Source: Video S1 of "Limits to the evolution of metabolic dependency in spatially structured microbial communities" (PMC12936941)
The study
The authors mix Escherichia coli wildtype cells with mutants that cannot make one amino acid (methionine, ΔmetA; tryptophan, ΔtrpC; or proline, ΔproC), load them at about 9:1 into microfluidic chambers (40 × 40 × 0.8 µm) and measure single-cell growth, with or without the amino acid supplied in the medium.

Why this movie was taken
It is an example of the raw fluorescence recordings used for segmentation and tracking. One chamber is shown in a single panel. Wildtype cells (sfGFP) are false-coloured cyan and auxotrophs (mCherry) magenta; both markers are constitutive and report cell identity only. Chambers open on one side to a main feeding channel and connect on the opposite side, by slits too narrow to load cells through, to a second one; M9 glucose medium flows continuously at 37°C. Frames are 5 min apart; the printed clock runs from 0 to 800 min. Scale bar 5 µm. The caption does not say which auxotroph is shown or whether the amino acid was supplied.

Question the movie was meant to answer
How do individual auxotroph and wildtype cells grow, divide and change position when they share a crowded chamber?

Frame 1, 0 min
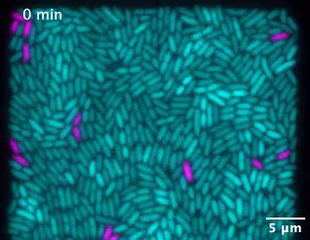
Two *E. coli* strains share a chamber barely one cell deep, so they grow as a packed monolayer. Wildtype cells (sfGFP) make all their amino acids from glucose and ammonium. The auxotrophs (mCherry) lack one biosynthetic enzyme, so they can build protein only as fast as they take up the missing amino acid, whether supplied in the medium or leaked by neighbours. Leaked molecules are quickly taken up by surrounding cells or washed away, so an auxotroph's growth should depend on who lies nearby and how close it is to the channels. Each elongating rod also pushes its neighbours, and in a full chamber growth must be balanced by cells leaving through the open side. Lineages therefore compete for position as well as nutrients.

The chamber is already full: wildtype rods, mostly about 2 µm long, lie side by side in locally aligned patches, as expected when growing rods press on one another. Only about a dozen auxotrophs are visible, well below the 1:9 loading ratio, perhaps through slower growth or chance loss while the chamber filled. Most lie singly or in end-to-end pairs, probably recent sisters, and nearly all touch wildtype cells, the potential donors. One frame cannot show whether they are growing, and mCherry brightness does not report it.

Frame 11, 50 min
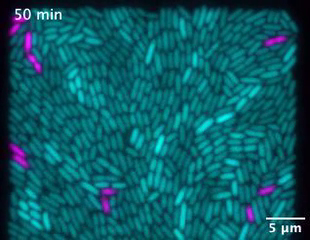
Wildtype growth has turned the packed layer into a slow conveyor toward the open side, which must lie beyond the cropped edge opposite the back wall. Since a full chamber cannot expand, each cell is pushed by all the growth behind it, so speed rises toward the exit. The lone auxotroph nearest the middle of the exit side travels about 8 µm in 15 min and is gone by 20 min, and the pair at the exit is gone by 5 min. The interior pair moves about 10 µm in 50 min, while auxotrophs in the back corners and against the side wall barely shift, probably helped by wall drag.

Shear also rearranges relatives: the interior pair swings from end-to-end to side-by-side, then to a right angle. Auxotrophs are growing, though modestly: several lengthen, and one in the back corner has constricted at midcell, but I see no clearly completed auxotroph division. Their fall to about eleven therefore reflects washout by position, not death; retention favours back and wall sites.

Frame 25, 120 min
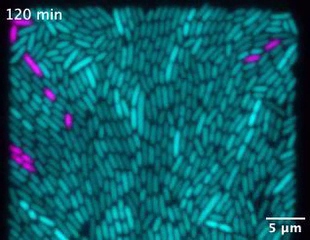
Auxotroph divisions now roughly offset losses to the conveyor. The interior pair and both cells near the opposite side wall are carried out between 60 and 75 min. The remaining lineages complete divisions, returning the count to about eleven. The constricted cell near the back corner has separated by 95 min, the one in the opposite corner by 120 min, and the side-wall pair becomes a cluster of about four. These auxotrophs are therefore getting enough amino acid to divide, though supply from medium or neighbours cannot be distinguished.

Position then shapes family structure. The wall cluster hardly moves, so its sisters stay together. The back-corner daughters are drawn about 4 µm apart with wildtype cells between them, because the daughter farther from the back wall moves faster. A bright wildtype lineage roughly doubles its distance from that wall in about an hour, suggesting a doubling time near 60 min if flow there reflects uniform growth. Toward the exit, sideways-lying wildtype patches turn into alignment with the outflow, probably through extensional shear.

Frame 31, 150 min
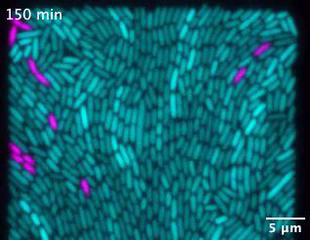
Shear is now splitting auxotroph families faster than they divide. The count stays at about eleven, with no loss and no clearly completed division. The two sisters in the stream drift from about 4 to 9 µm apart, as the leader moves nearly 9 µm toward the exit and the trailing cell less than 4 µm. Speed rising with distance from the back wall fits a layer driven by growth throughout its depth. Meanwhile the side-wall cluster stays put, so its kin remain neighbours, while the drifting sisters are surrounded by wildtype, the potential donors.

A bright wildtype lineage in the middle lengthens by roughly 40%, supporting a doubling time near 60 min. The drifting auxotrophs appear to lengthen less, perhaps from limited amino acid supply, though blur makes short cells hard to measure. Nearer the back corner, the longest auxotroph reaches about 4 µm and kinks near midcell from 145 min, probably at a forming septum. The lower cell near the opposite corner rotates toward the outflow.

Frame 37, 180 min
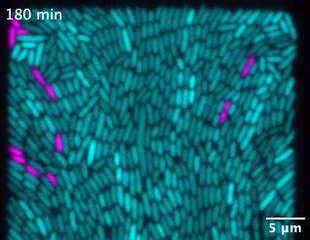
Growth in the layer is now breaking up even the side-wall auxotroph family, which weakens my view that wall position keeps kin together. Two sisters stay stacked at the wall, but from 160 min the other two are drawn into an end-to-end string, the farthest moving about 3 µm inward and toward the exit. Wall drag probably protects only cells in direct contact with it.

One loss and one division leave the auxotroph count near eleven. The leading cell speeds out of view after 165 min, while its sister moves only about 3 µm. The long, kinked auxotroph near the back corner has resolved into two end-to-end cells by about 165 min, supporting the septum reading. The opposite sisters turn into the outflow, separate from about 4 to 7 µm, lengthen and appear to pinch at midcell, so auxotroph growth continues.

A central wildtype filament lengthens from roughly 6 to 8 µm without dividing: its division, but not its growth, seems blocked.

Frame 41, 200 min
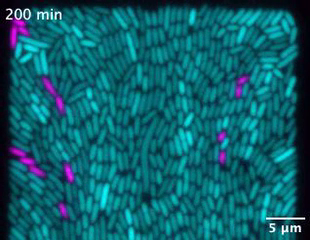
Auxotrophs gain ground in this interval: divisions add about two cells and none is lost, so thirteen or fourteen are visible. The two pinched sisters confirm the midcell constriction seen earlier. The one nearer the exit has split by 185 min, and a wildtype cell sits between its daughters by 200 min. The other folds into a bent pair from 195 min, probably as its halves separate.

The side-wall family keeps unravelling. One stacked sister slides off its partner, leaving a staggered chain of three with only the innermost cell still touching the wall, which supports drag protecting only direct contact. The farthest relative runs about 4 µm toward the exit, while the chain's tip barely moves. The end-to-end pair near the back corner travels about 2 µm without parting, so kin flowing in single file can stay together longer.

The wildtype filament, now about 9 µm long, still does not divide and bows, probably under uneven pressure from growing neighbours.

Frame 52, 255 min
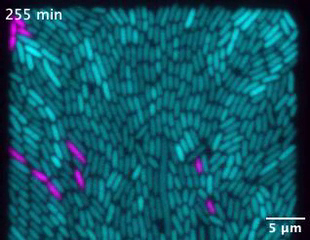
The outflow now removes auxotrophs faster than they divide. All four cells nearest the exit are swept out: the two on the side-wall family's side by 230 min, the split sisters by 245 min. About ten remain. The only clear separation is the bent pair's, confirming that it was dividing: it straightens, parts by 245 min, and its members end about 5.5 µm apart with wildtype between them. In the back corner, the auxotroph lying along the wall begins to narrow at midcell from about 250 min, so it is preparing to divide. The other survivors lengthen at most modestly in 55 min, probably slower than wildtype, though they are few.

The single-file pair travels about 10 µm before a gap opens at 250–255 min, so that alignment only delayed separation. The wall cell holds its place while its two relatives slide inward as a pair, again supporting contact drag.

The undivided wildtype filament reaches about 12 µm and lies along the outflow, yet moves only about 4 µm as neighbours pass. Brief gaps near its leading end, widest around 210 min, may be its wake, perhaps because its length adds drag.

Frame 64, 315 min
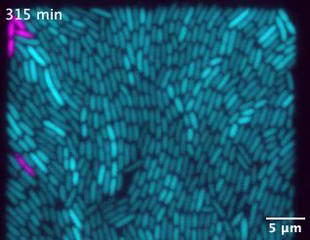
The outflow has now carried away most auxotrophs: six more leave and the one division I can see does not replace them. About five remain, four in the back corner and one near the side wall. They leave in order of nearness to the exit: the two downstream of the middle by about 285 min, the former single-file pair by about the same time, and the side-wall pair, still end to end, by 315 min. This is washout rather than death.

The survivors still grow. In the corner, the notch in the wall-hugging auxotroph deepens into a clear boundary between about 265 and 300 min, so it has divided into two end-to-end cells. The cell by the side wall lengthens from roughly 2.8 to 3.6 µm, well short of doubling in an hour, and its tip comes off the wall as it slides about 1.5 µm, so contact drag only delays departure.

The wildtype filament is swept toward the exit by about 310 min, still undivided. Gaps beside sideways-turned wildtype rods now form away from its earlier position and drift with the flow, weakening my wake explanation. Probably misaligned rods pack poorly where pressure drops toward the exit.

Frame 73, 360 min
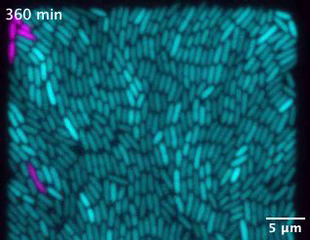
The auxotrophs hold on through this interval: none is washed out, but they fall further behind in growth. The cell near the side wall lengthens only from about 3.6 to 4.3 µm in 45 min. With its earlier growth, this suggests a doubling time near 170 min, roughly three times the wildtype estimate. Meanwhile, several bright wildtype rods between it and the back corner divide by about 340 min. Scarce amino acid probably limits the auxotroph, though one cell cannot establish that.

Position still protects it. It turns toward the outflow and drifts about 2.3 µm, whereas a wildtype rod that divides farther inside travels about 11 µm. The corner auxotrophs barely move. Their end-to-end pair along the wall extends together by almost 1 µm, and beside it two angled auxotrophs now lie side by side.

The large gap rides out of view by about 330 min, and smaller ones appear beside misaligned rods upstream. This favours transient packing defects; I see no clear lysis.

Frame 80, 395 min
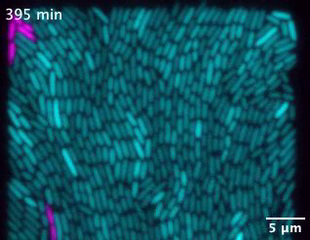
The last auxotroph outside the back corner is now being carried out while still growing. It lengthens from about 4.3 to 5.1 µm by 390 min and seems to narrow near midcell, probably preparing to divide. Its trailing end moves only about 1–1.5 µm in the first 20 min, then about 4 µm in the next 15, and its leading end reaches the edge of view. This acceleration fits reduced wall drag plus faster flow toward the exit.

Its slow growth is not unique: two bright wildtype rods between it and the back corner lengthen only about 15–20% in 35 min, similar to the auxotroph. The layer as a whole still flows outward as if doubling in about an hour, however, so this auxotroph lags the wildtype average even if not every wildtype cell. Local conditions and cell-to-cell variation may contribute alongside amino acid scarcity.

The corner auxotrophs barely move or lengthen, and the end-to-end pair stays in place along the wall. Position preserves this lineage, but without visible expansion. Elsewhere, a gap opens around 385 min and closes by 395 min, again favouring transient packing defects.

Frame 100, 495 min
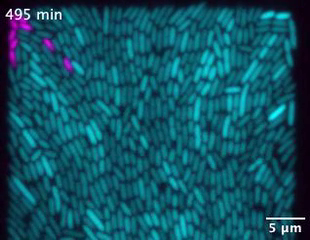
The back-corner auxotrophs have become a source: instead of only persisting, they now divide and feed daughters into the outflow. One angled rod pinches near midcell by about 400–410 min. Its inner part stays, while its outer daughter leaves side by side with the auxotroph next to it by 425 min. The two swing end to end by 435 min and part by 460 min, so they are probably close relatives rather than direct sisters. Shear then widens their centre-to-centre distance from about 2 to 4 µm. The wall pair now looks like three. About six are visible, revising my view that this lineage was not expanding, though strong signal blurs the corner count.

The last cell outside the corner leaves by 435 min. Its trailing end moves about 4 µm in 35 min, while a wildtype rod farther from the wall moves about 7 µm and catches up, again suggesting wall drag.

Slow growth is not auxotroph-specific: a bright wildtype near the opposite side wall barely moves, lengthens only about 20% and does not divide in 100 min. A wildtype in the other back corner does divide by 445 min.

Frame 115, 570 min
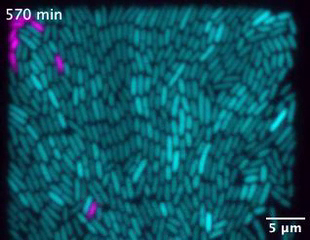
Growth keeps pulling the two drifting auxotrophs apart while the corner family rebuilds behind them. From about 4 µm, their separation widens to nearly 20 µm: the leader travels about 19 µm, fastest after 520 min, while the trailing cell moves about 3 µm. A small initial difference in position is thus amplified by faster flow toward the exit. The leader also swings through the outflow direction to the opposite tilt. Neither loss nor clear division occurs, leaving about six auxotrophs.

The corner chain extends by roughly 2 µm, and the cell on its back-wall arm now angles outward, probably the next to be released. Both drifting auxotrophs lengthen only about 10–20% in 75 min, whereas a wildtype rod in the opposite corner lengthens about 50%, and a long central one grows from about 4 to 5 µm by 520 min and appears to divide around 530. Amino acid scarcity could explain this, but the bright wildtype near the opposite side wall is also slow and still undivided.

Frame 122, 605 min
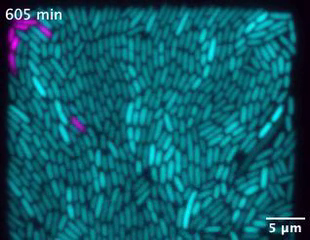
The second drifting auxotroph has now entered the faster outflow, while the corner family remains the source. Its leading relative leaves view between 575 and 580 min, another washout. The trailing cell, previously nearly stationary, moves about 8 µm in 35 min, overtaking wildtype cells on its wall side that advance only about 2 µm. About 3 µm of this comes in the last 5 min as it tilts toward 45°, so the packed layer probably yields partly by sudden slips between neighbouring files. It lengthens only about 10%, so its movement is driven by growth in surrounding cells.

The corner chain's outer arm swings inward by about 1 µm but has not detached. About five or six auxotrophs remain, with the corner count uncertain.

The slow wildtype near the opposite side wall has divided by about 595 min, so its earlier slowness was temporary and makes a weak comparison for auxotroph growth. The dark lane beside its daughters is a second filament with little sfGFP: in the companion phase-contrast recording it grows from roughly 6 to 9 µm in this interval. That is close to the layer's one-hour doubling, so here too division, not growth, seems blocked.

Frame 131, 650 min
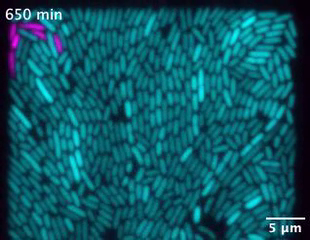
The layer now seems to yield in bursts rather than flow smoothly. From 605 to 640 min the last drifting auxotroph moves about 12.5 µm to the exit, roughly two to four times as far as wildtype rods on either side, and is then carried out. It lengthens little, so its neighbours' growth carries it. Its wall-side end swings ahead as it tumbles to line up with the outflow; wall drag alone should hold that end back, so it probably rides a local slip between files.

A gap near the exit widens from about 630 min. Between 645 and 650 min others open across the layer, even beside the back wall, where speed more than doubles to about 0.4 µm in 5 min; one bright wildtype travels about 4 µm after 0.8 µm in the preceding step. Such a simultaneous loosening fits a jam near the exit giving way, or a brief pressure change in the channels, better than lysis of scattered cells.

The dim wildtype filament reaches roughly 11 µm by 620 min. The corner family releases its outer-arm cell, now separated from its kin by wildtype. About six auxotrophs remain, suggesting growth or division there has offset the loss.

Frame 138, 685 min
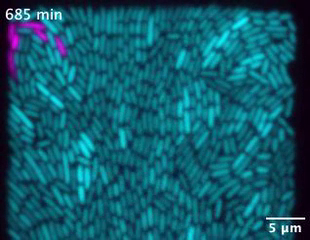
Wildtype growth is repacking the layer and restarting the conveyor after its sudden yield. Outflow almost stops from 650 to 655 min, even beside the back wall, then recovers. Interior gaps mostly close by 660 min and the large exit gap by 670 min. A bright wildtype rod in the middle advances only about 0.2 µm from 650 to 660 min, then about 3.5 µm by 685 min. New cell volume therefore seems to fill empty space before pressure can drive outflow. This fits a sudden loosening of the layer, whether by jam release or a pressure change.

The conveyor remains uneven: a wildtype rod near the exit on the opposite side turns toward the outflow but barely advances, while cells from the opposite back corner also shift toward the middle. The dim filament there probably breaks into shorter rods by about 670 min, so its division block seems to lift.

The auxotrophs keep their refuge, at about six with no loss or clear division. Their released outer cell moves only about 0.5 µm and lengthens about 10–15%. A wildtype rod nearby lengthens about 30% and appears to divide by 685 min, consistent with amino acid limitation, though one pair cannot prove it.

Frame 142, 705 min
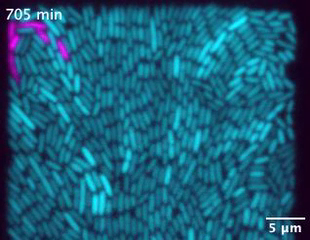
Neighbouring files of wildtype cells are slipping past one another, which supports the idea of bursty yielding. Two bright rods on the auxotrophs' side of the midline stay side by side until 695 min; by 700 min one jumps about 2.5 µm while its partner hardly moves, and by 705 min they lie more than 4 µm apart. Another bright wildtype group, previously side by side, becomes an end-to-end string whose leader travels about 7–8 µm in 20 min, against 3 µm for a rod only a few micrometres away. Shear therefore breaks up neighbours of either strain, not just auxotroph families. Small gaps open and refill within 5–10 min, as expected for packing defects.

Growth continues beneath this: the slower rod lengthens about 20–25% and appears to pinch, again suggesting a doubling time near an hour.

About six auxotrophs remain in the corner. The released cell moves about 0.7 µm and lengthens little, while the lower tip of the wall chain bends inward, probably the next to leave the wall's shelter.

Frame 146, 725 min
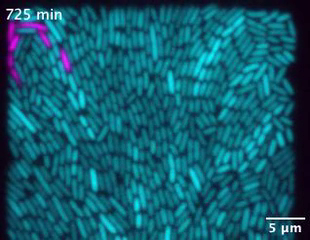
The layer keeps growing and yielding in fits. In the central file, one bright wildtype rod advances about 2.7 µm between 705 and 720 min, then nearly 4 µm in the next 5 min. A rod toward the auxotrophs' side covers only about 1 µm in that final step, while another hugging the side wall barely moves in 20 min, as wall drag predicts. The bright cluster near the exit is largely carried out.

The pinched wildtype rod splits into two end-to-end cells as it travels about 7 µm, confirming the septum reading. Their combined length rises by about 25–30%, again near a one-hour doubling. A wildtype downstream of the auxotrophs also divides by 720 min.

The released auxotroph moves faster, about 1.3 µm, but hardly lengthens. Behind it, the corner family's inner arm swings outward, probably the next to leave, and notches along the side-wall chain suggest three cells. Six or seven auxotrophs remain, though sharper focus may explain the clearer notches.

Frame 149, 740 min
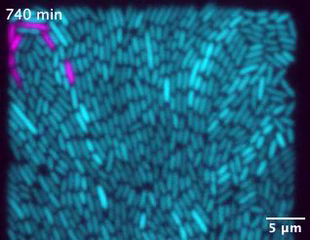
The layer now yields mainly along its midline, where wildtype cells are carried out faster than growth behind can replace them. A bright midline rod travels about 8 µm in 15 min, roughly half of it between 730 and 735 min, whereas rods flanking it move about 2.5 and 5 µm, and one on the side wall scarcely moves. A bright pair just upstream advances only about 3.5 µm, so the distance between them roughly doubles. An hour-long doubling time would add less than 20% here, so neighbours must slip in from the sides or ranks must part. A transverse gap between them by 740 min suggests the ranks do part, as in the jam-release idea; I see no clear lysis.

The released auxotroph picks up speed, moving about 1.7 µm in file with wildtype cells, but stays near 3 µm long, so it is being carried rather than growing appreciably. The inner arm swings outward another 0.5 µm, still attached. The auxotroph count stays at six or seven.

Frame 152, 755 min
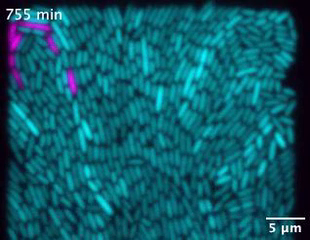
The conveyor is now loosening and jamming in different places at once, as wildtype outflow redistributes the packing. In the middle, a rod turning crosswise to the flow moves about 4.5 µm in 15 min, while the bright midline rod upstream advances only 1.5 µm; gaps open between them by 755 min. The earlier gap, nearer the exit, is gone, so loosening probably spreads upstream as each departing rank leaves space for the next.

Files nearer the auxotroph side show the opposite. A bright wildtype pair speeds up, covering about 3.5 µm, but the rod ahead manages only about 1 µm. Their spacing roughly halves and that rod tilts more, mostly after 750 min, probably pushed over by the cells behind.

The released auxotroph slows to about 1.1 µm and barely lengthens, so its recent acceleration was not steady. The corner family's inner arm swings outward about 0.8 µm, still touching its kin. Six or seven auxotrophs remain.

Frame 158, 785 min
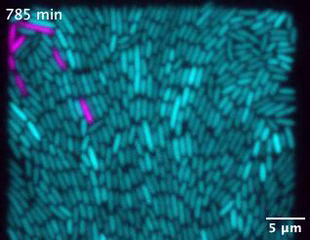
Wildtype growth now drives the conveyor more smoothly, without the large slips of recent intervals. The released auxotroph moves about 4.2 µm, speeding up gradually, and a bright midline wildtype rod moves about 5 µm. Both end nearly half as far again from the back wall, close to what is expected if the layer behind doubles in about an hour, although a wildtype pair downstream of the auxotroph lags at 3.9 µm.

The inner-arm auxotroph detaches by about 775 min and ends some 2 µm from its kin, with wildtype in between. The corner has thus released another founder, as predicted. This cell and the earlier released one each lengthen by roughly 5–10%, while the midline wildtype rod lengthens about 20%: the auxotrophs are growing, but slowly, consistent with amino acid limitation.

The wildtype on the auxotrophs' side wall divides by about 775 min but extends only about 10%, so slow elongation is again not auxotroph-specific. About seven auxotrophs remain; the back-wall one is tilting inward, probably pushed by wildtype growing behind it.

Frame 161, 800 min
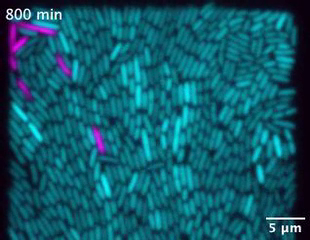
The conveyor has become uneven again, so its smoother phase was brief. The first released auxotroph moves about 4 µm in 15 min, roughly twice its previous speed, and the wildtype ahead keeps pace. A wildtype file nearer the midline covers about 5.5 µm, yet the bright midline rod advances only 1.3 µm and nearly stalls after 795 min. A sideways wildtype downstream of the auxotroph swings past crosswise, as expected between files moving at different speeds, and a small gap opens beside it. The midline rod is probably held up by misaligned cells ahead.

Both released auxotrophs lengthen by only about 5%, as does the midline rod within error, so this comparison does not show amino acid limitation. The second moves about 1 µm. The auxotroph lying off the back wall grows more clearly, to more than 5 µm, without a visible division. The tip of the side-wall chain draws away from its kin, probably becoming the third founder, as predicted.

About seven auxotrophs remain at the end. Their lineage has persisted because corner cells replace relatives washed out, despite slow growth.

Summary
In this full monolayer, each growing rod pushes its neighbours, so growth becomes outflow toward the open side. Speed generally rises with distance from the back wall, while side walls slow cells they touch. The outflow implies that the mostly wildtype layer doubles about once an hour, though single cells vary widely. Auxotrophs must import an amino acid; their elongation and divisions show that they obtain some, from medium or neighbours.

Auxotroph divisions roughly offset washout at first, keeping about 11–14 cells visible until 200 min. Outflow then removed most lineages, leaving about five by 315 min, four in one back corner. From about 400 min these divided and released cells into the flow. The corner family persisted as these were carried away, and about seven cells remained at 800 min. Shear separated relatives of both strains. Wildtype flow was uneven, with sudden slips, gaps and repacking, most clearly between 645 and 755 min.

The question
Largely for position, partly for growth. Auxotrophs near the exit left within minutes to hours, while the corner lineage lasted (0, 315, 495 and 800 min). Divisions were visible at 95–120, 165, 185, 245, 265–300 and about 400–415 min. Two released relatives moved from about 2 to nearly 20 µm apart by 570 min.

Auxotrophs grew more slowly than the layer. Elongation gives doubling times of roughly 90–180 min in the first hours, about 170 min for the side-wall cell (255–360 min), and near 300 min for released cells late in the movie (2.4 to 3.3 µm between 650 and 800 min). Some wildtype cells were just as slow. With few auxotrophs, and strain and amino acid supply unstated, the movie cannot establish amino acid limitation or cross-feeding.

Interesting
1. The back corner became an auxotroph source. Sheltered position may let a slow-growing lineage outlast others, though nutrients from the slit side could also help. I am confident of its persistence, but not of the cause. Test: two differently labelled wildtypes in many chambers, then auxotrophs with the slit-side supply altered.

2. The layer yielded in bursts, with neighbouring files slipping (700, 730–735 min) and gaps opening throughout it at 645–650 min, followed by a near standstill. The gaps hold no visible cell remains in the companion phase-contrast recording. Jam release near the exit or a pressure change in the channels could explain this; I am sure of the burst, not the cause. Test: faster imaging of several chambers at once, with varied exit width and logged pressure.

3. Two wildtype filaments grew without dividing: one from about 6 to 12 µm (150–255 min), still undivided when it left, and a dim one from about 6 to 11 µm (570–620 min) that probably divided by 670 min. Division was probably blocked while growth continued, perhaps by DNA damage. The lengthening is clear; the cause is a guess. Test: SOS and FtsZ reporters with a nucleoid stain.

